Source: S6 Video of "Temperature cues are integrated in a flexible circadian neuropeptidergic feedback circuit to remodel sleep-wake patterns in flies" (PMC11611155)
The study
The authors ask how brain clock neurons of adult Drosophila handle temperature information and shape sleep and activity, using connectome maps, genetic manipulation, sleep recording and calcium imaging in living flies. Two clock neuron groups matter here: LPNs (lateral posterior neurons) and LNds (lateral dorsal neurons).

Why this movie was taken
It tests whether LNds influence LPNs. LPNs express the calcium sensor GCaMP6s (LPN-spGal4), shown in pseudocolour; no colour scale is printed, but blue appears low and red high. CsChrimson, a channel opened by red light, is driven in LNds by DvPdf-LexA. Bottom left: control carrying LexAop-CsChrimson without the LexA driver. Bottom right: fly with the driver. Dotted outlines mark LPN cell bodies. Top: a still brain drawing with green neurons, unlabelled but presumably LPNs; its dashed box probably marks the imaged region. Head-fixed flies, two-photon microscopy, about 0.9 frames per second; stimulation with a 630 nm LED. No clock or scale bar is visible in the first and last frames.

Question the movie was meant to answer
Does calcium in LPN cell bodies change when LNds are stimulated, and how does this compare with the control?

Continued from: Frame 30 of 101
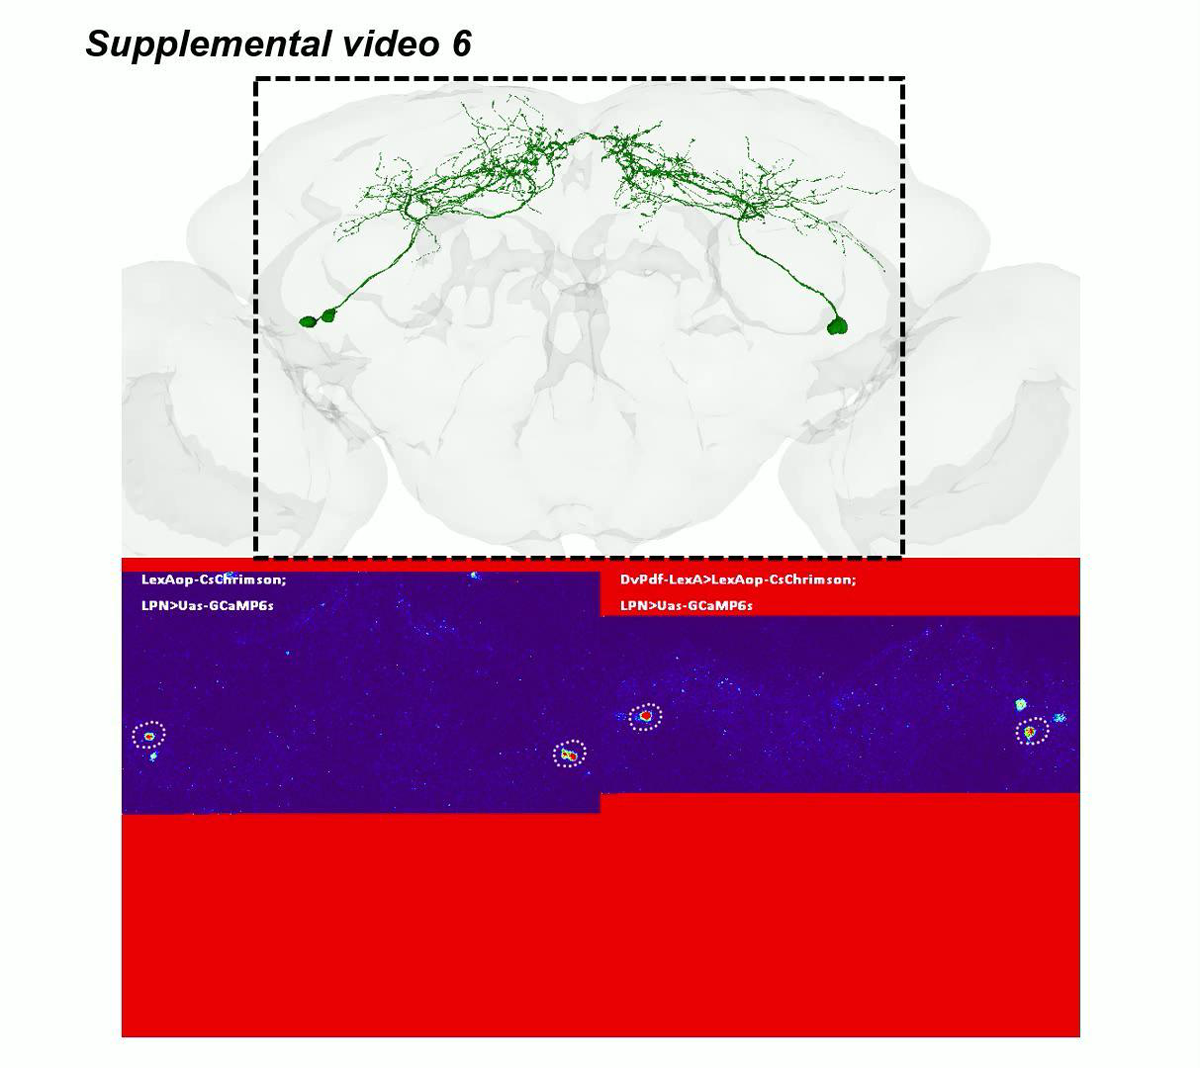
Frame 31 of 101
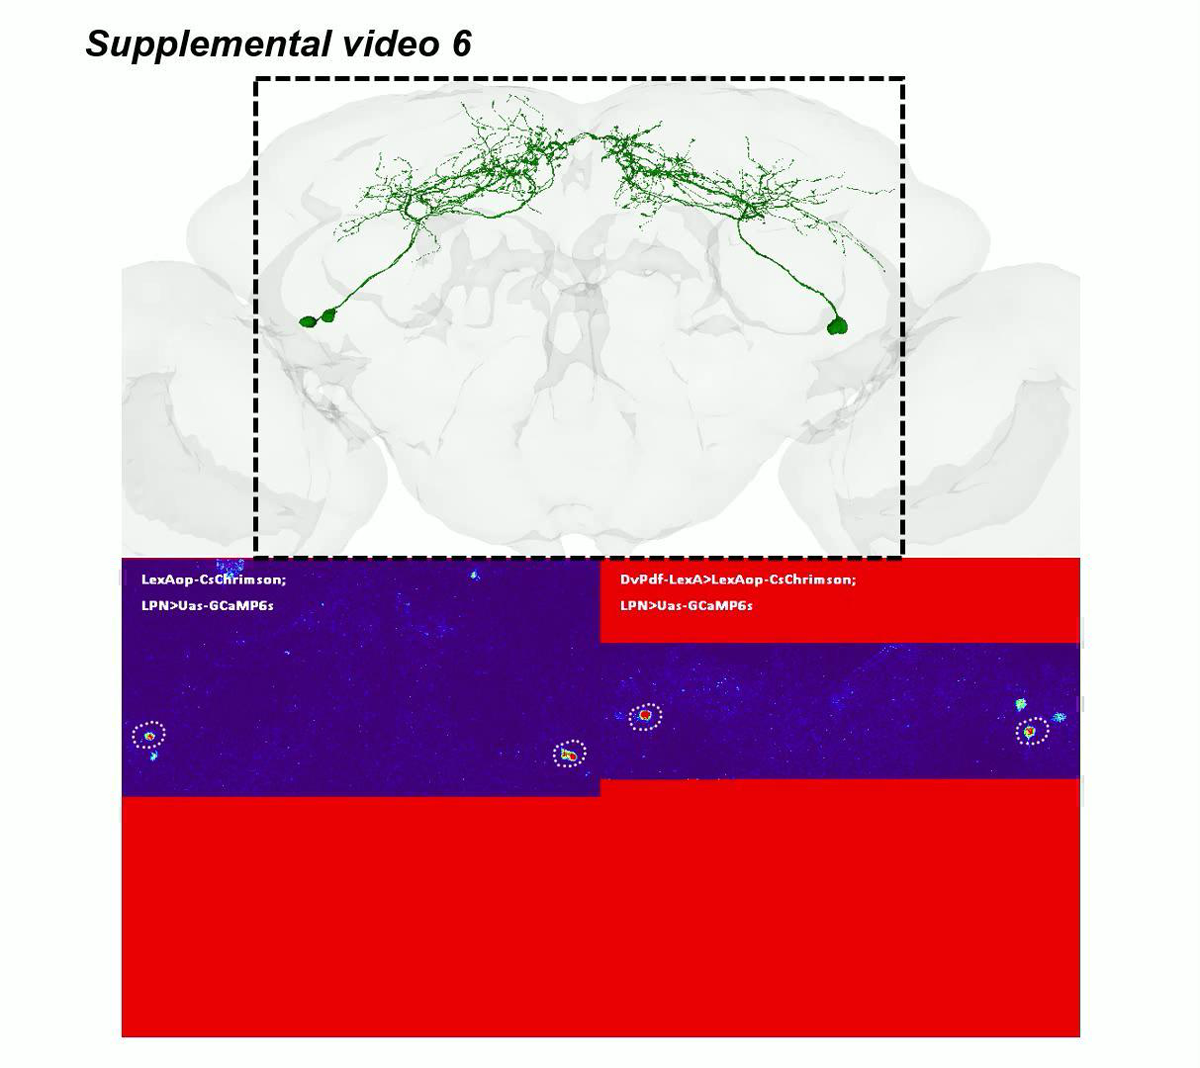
LPN calcium in the driver fly stays raised in a second, independent stimulated scan, since the zones saturated by LED light have shifted in both flies. Both outlined driver somata keep the levels of the first stimulated scan, with the brighter one still filled by a top-of-range core. The unoutlined cell stays bright as well. The control somata stay near baseline, one with a slightly smaller core that is within flicker.

Two scans in a row above every pre-light scan, in both hemispheres, make chance flicker a weaker explanation and support net excitation of LPNs by LNds. LNds have been driven for only about 1 to 2 s, so a slow neuropeptide effect has had little time to develop and a faster path, direct or through intermediates, would fit more easily. Calcium has not climbed between the two scans. Entry may already match clearance, although clipping hides any growth in the brighter soma.

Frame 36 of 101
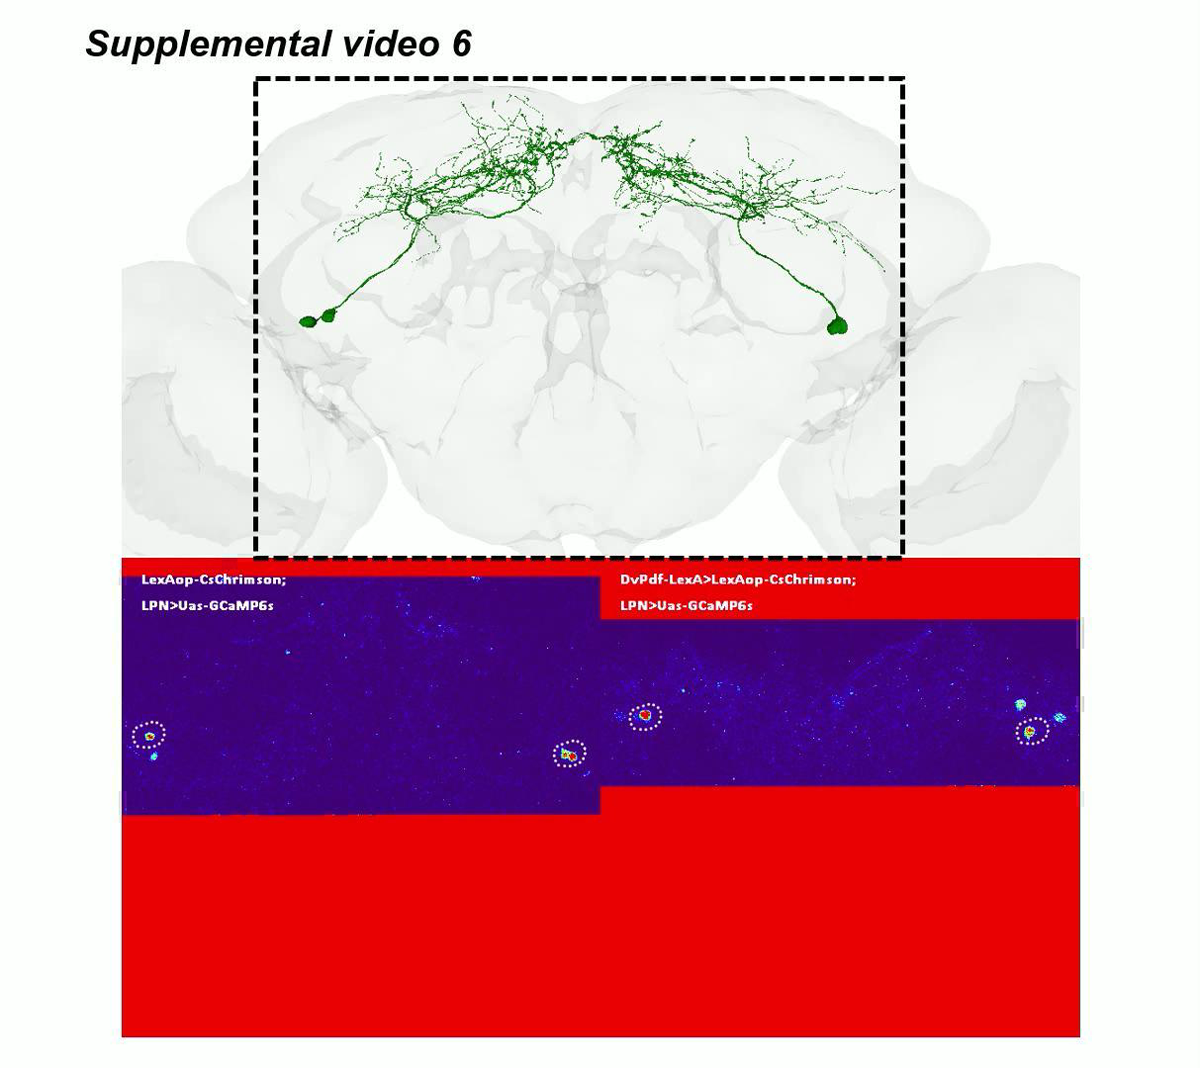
LPN calcium in the driver fly stays raised through a third stimulated scan, after about 2 to 3 s of LNd drive. The brighter outlined soma keeps its enlarged core, and its opposite partner dips slightly but remains above all its pre-light levels. The small opposite shifts between the two look like scan flicker on top of a shared raised level. The control somata hold near baseline under the same light.

A steady raised level would fit LNd excitation that LPN calcium clearance now balances, or an input that adapts after its onset. GCaMP6s does not keep climbing in the dimmer soma, which is not clipped at the top of the display, so excitation does not appear to be building. Nothing suggests inhibition.

A faint oblique streak in the driver fly's dorsal brain could be LPN neurites or a tissue edge, and is too weak to read as calcium entry.

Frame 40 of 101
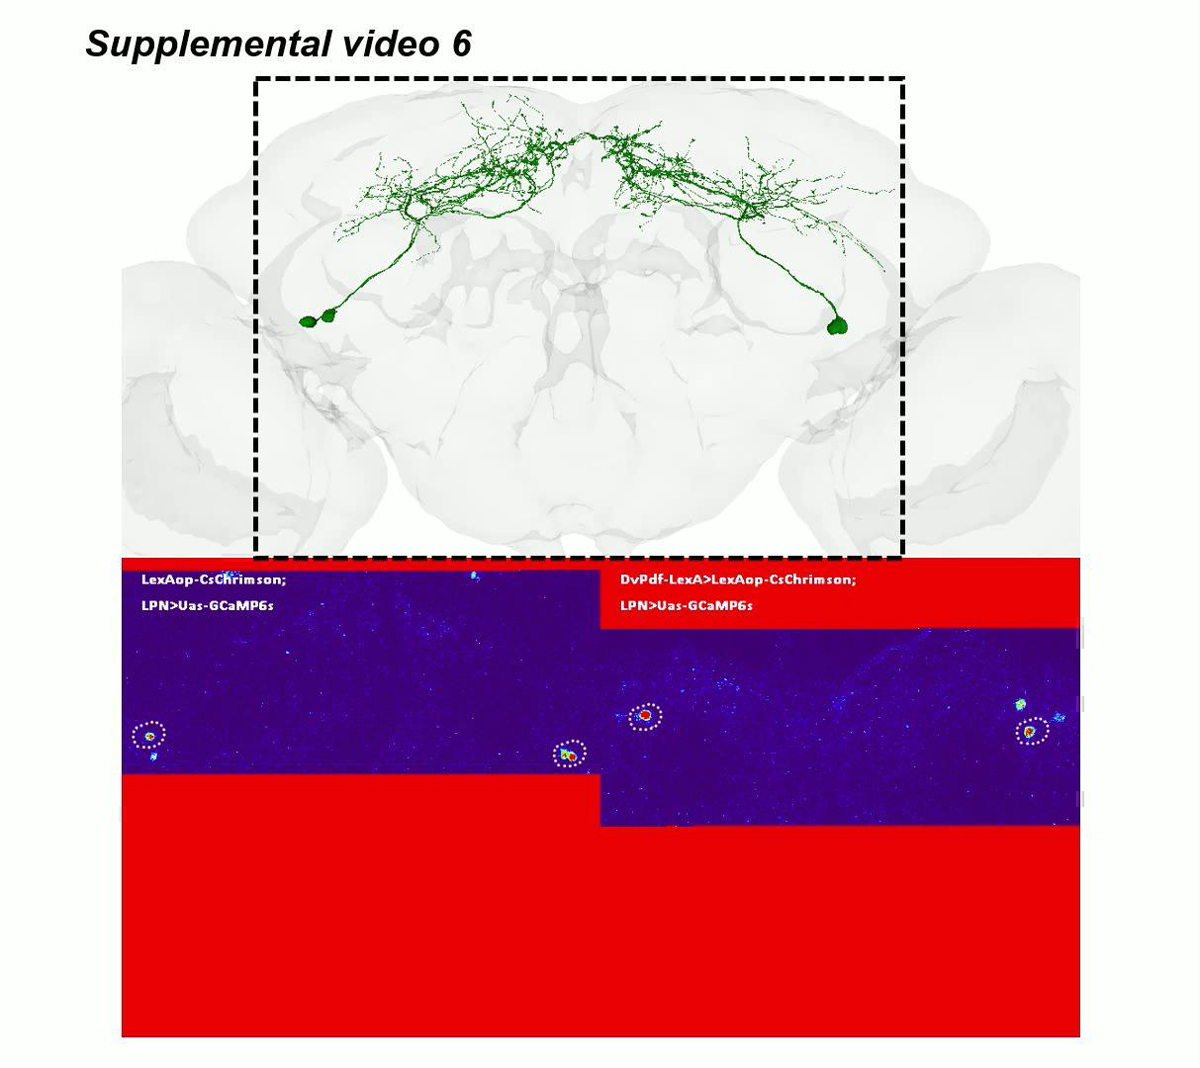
LPN calcium in the driver fly remains raised in a fourth stimulated scan, about 3 to 4 s into LNd drive. The brighter outlined soma keeps its large top-of-range core, its opposite partner stays well above its pre-light level, and the unoutlined cell beside that partner is also brighter than before the light. The control somata hold their level, so the red light alone has no visible effect on them.

The absence of a further climb does not argue against excitation. A steady train of LNd input would bring calcium entry and clearance into balance, and the brighter core cannot report more because it is clipped. A neuropeptide signal that builds slowly should have produced a growing response in the unclipped soma, and none is visible, so it is not needed to explain the onset.

The oblique dorsal streak in the driver fly recurs in place without brightening. It slopes opposite to the drawn LPN arbor on that side, so it is more likely a tissue boundary than LPN neurites.

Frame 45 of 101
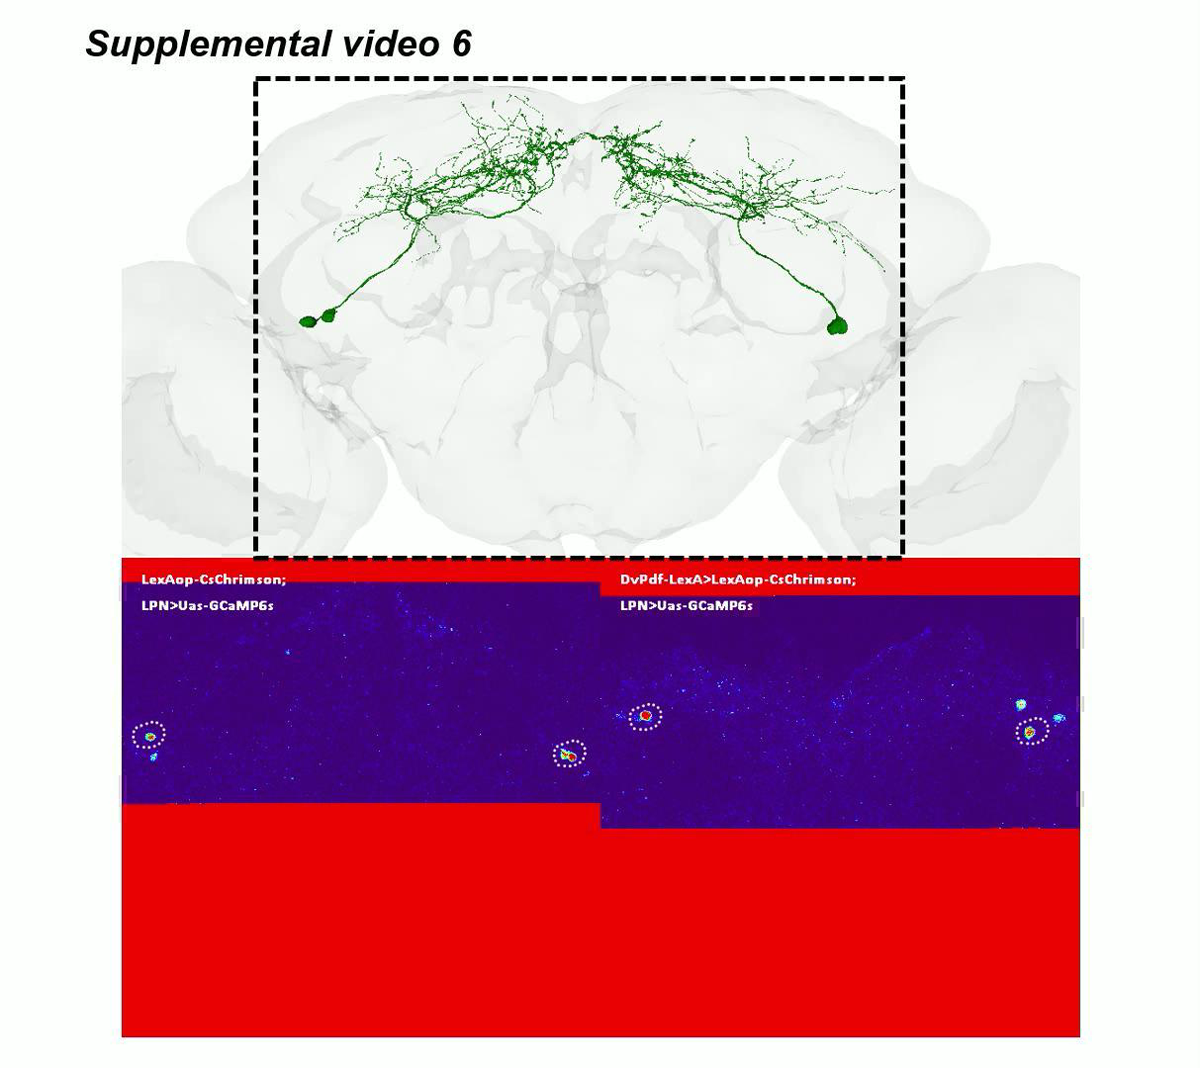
LPN calcium in the driver fly is still raised in the fifth stimulated scan, about 4 to 5 s into LNd drive. Both outlined somata are slightly lower than in the scan before but remain above every pre-light scan, the brighter one with its large top-of-range core. The control somata change little under the same light.

Five independent scans now agree. They put the brighter soma about 20% and its dimmer partner about 40% above most of their baseline on the display scale, which flicker cannot easily produce in both hemispheres together. This supports net excitation of LPNs by LNds, or by PDF neurons if the driver labels them here, and gives no sign of inhibition during the light. The level neither builds nor collapses, so LPN calcium has probably settled where entry matches clearance. The slight fall could be early adaptation but is within flicker.

With more dorsal brain free of LED saturation, the oblique streak follows the border between speckled tissue and a darker zone, which supports a tissue edge rather than LPN neurites.

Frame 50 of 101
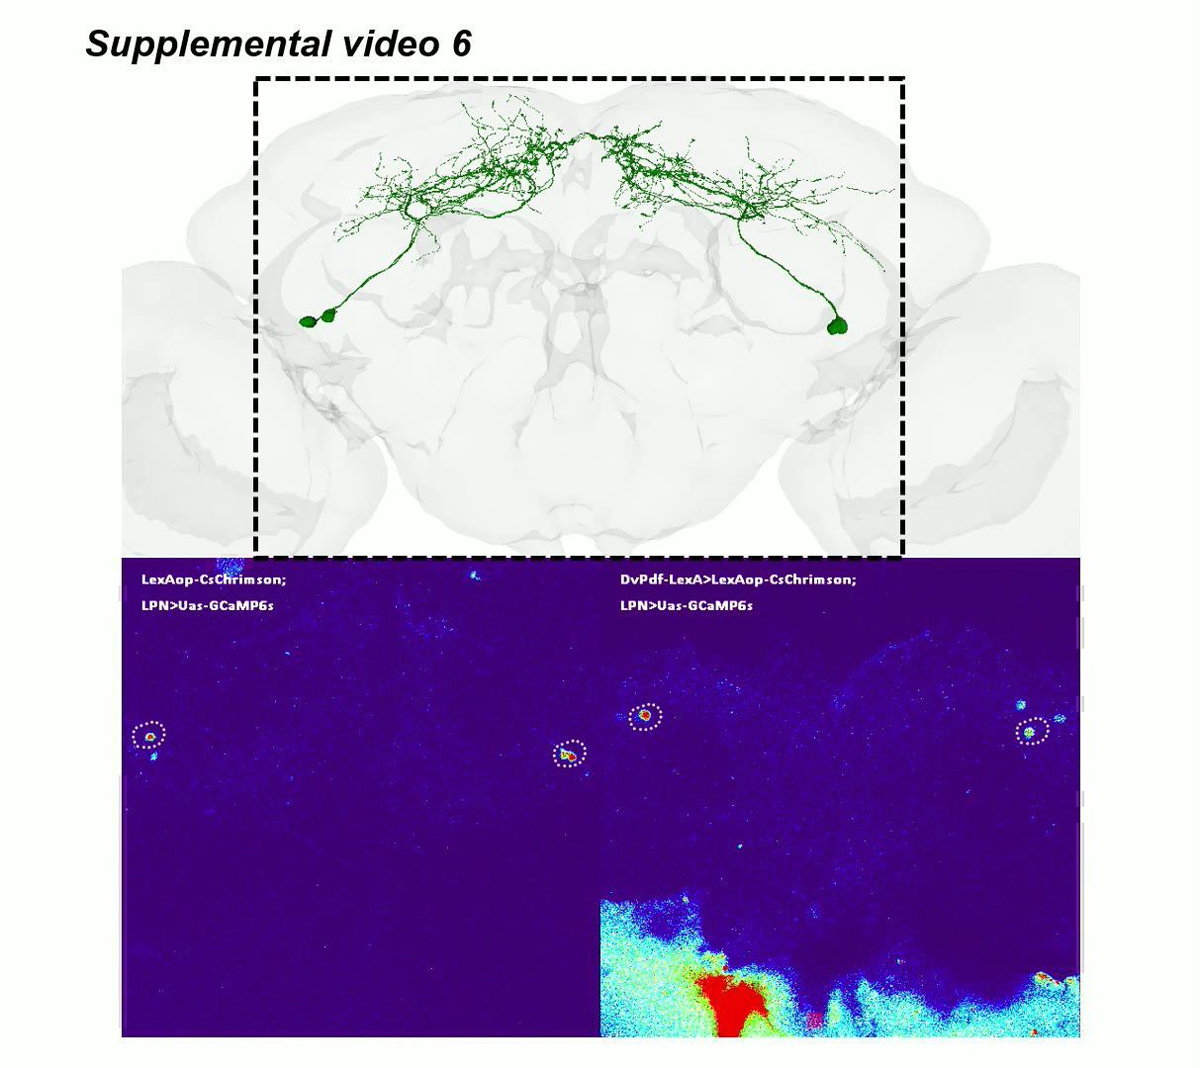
LNd stimulation has ended, because LED saturation is gone from both fields, and LPN calcium falls in both hemispheres of the driver fly, unevenly. The dimmer outlined soma returns to its pre-light level within this one scan, and the unoutlined cell beside it also falls, to just below its starting range. The opposite soma keeps some extra signal, but its top-of-range core shrinks to about half. The control somata do not fall, and one has a slightly fuller core.

The loss of LNd excitation would let LPNs clear calcium toward rest, and the timing, within about a second of the last light, fits. The brighter soma may lag because it was more strongly loaded with calcium or still fires, while GCaMP6s itself decays over about a second or more. The tissue between the cells has the same brightness as during the light, so removal of stray light does not explain the fall. Inhibition is not needed, since the dimmer outlined soma has reached baseline rather than clearly passed below it. The LNds were driven for about five scans, or 5 to 6 s.

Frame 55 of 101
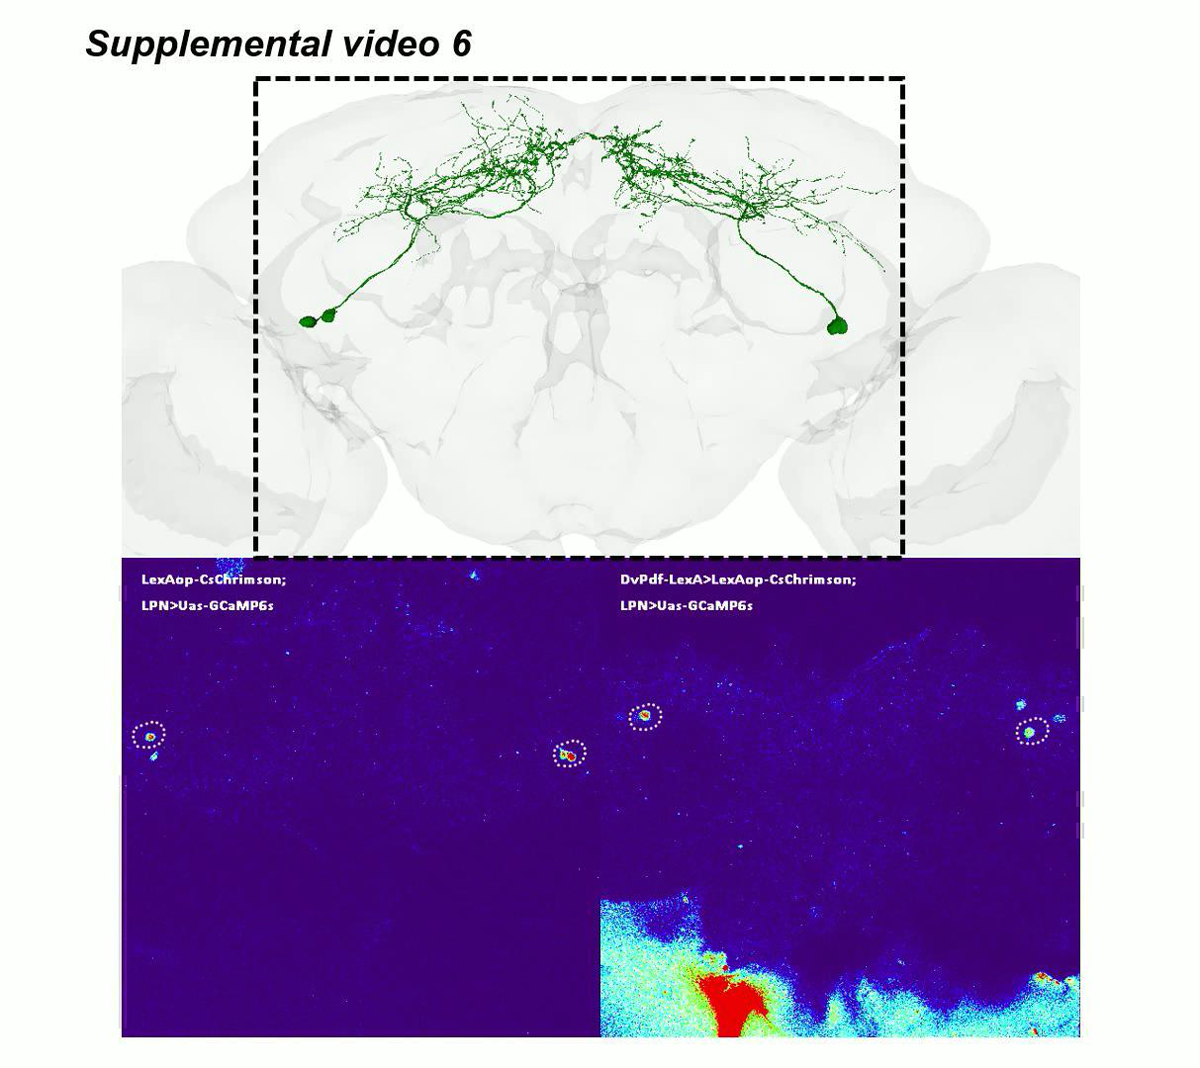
LPN calcium is now back at the pre-light level in both hemispheres of the driver fly, about one scan (roughly 1 s) after the first scan without light. The brighter outlined soma, which still carried extra GCaMP6s signal at frame 50, falls to its baseline, with a bright core no larger than before stimulation. Its opposite partner stays at rest without falling further. The control somata change little, and their touching pair keeps its bright core.

Because the LED was already off in the previous scan, removal of stray light cannot explain this second step. The pace fits second-scale GCaMP6s decay as LPNs clear calcium after losing LNd drive, slower in the cell that held the brighter core. Rise with the light and return after it, in both somata, make LNd excitation a better account than drift or bleaching, which would not reverse. Neither outlined soma is clearly below its pre-light level, so there is no sign of delayed inhibition.

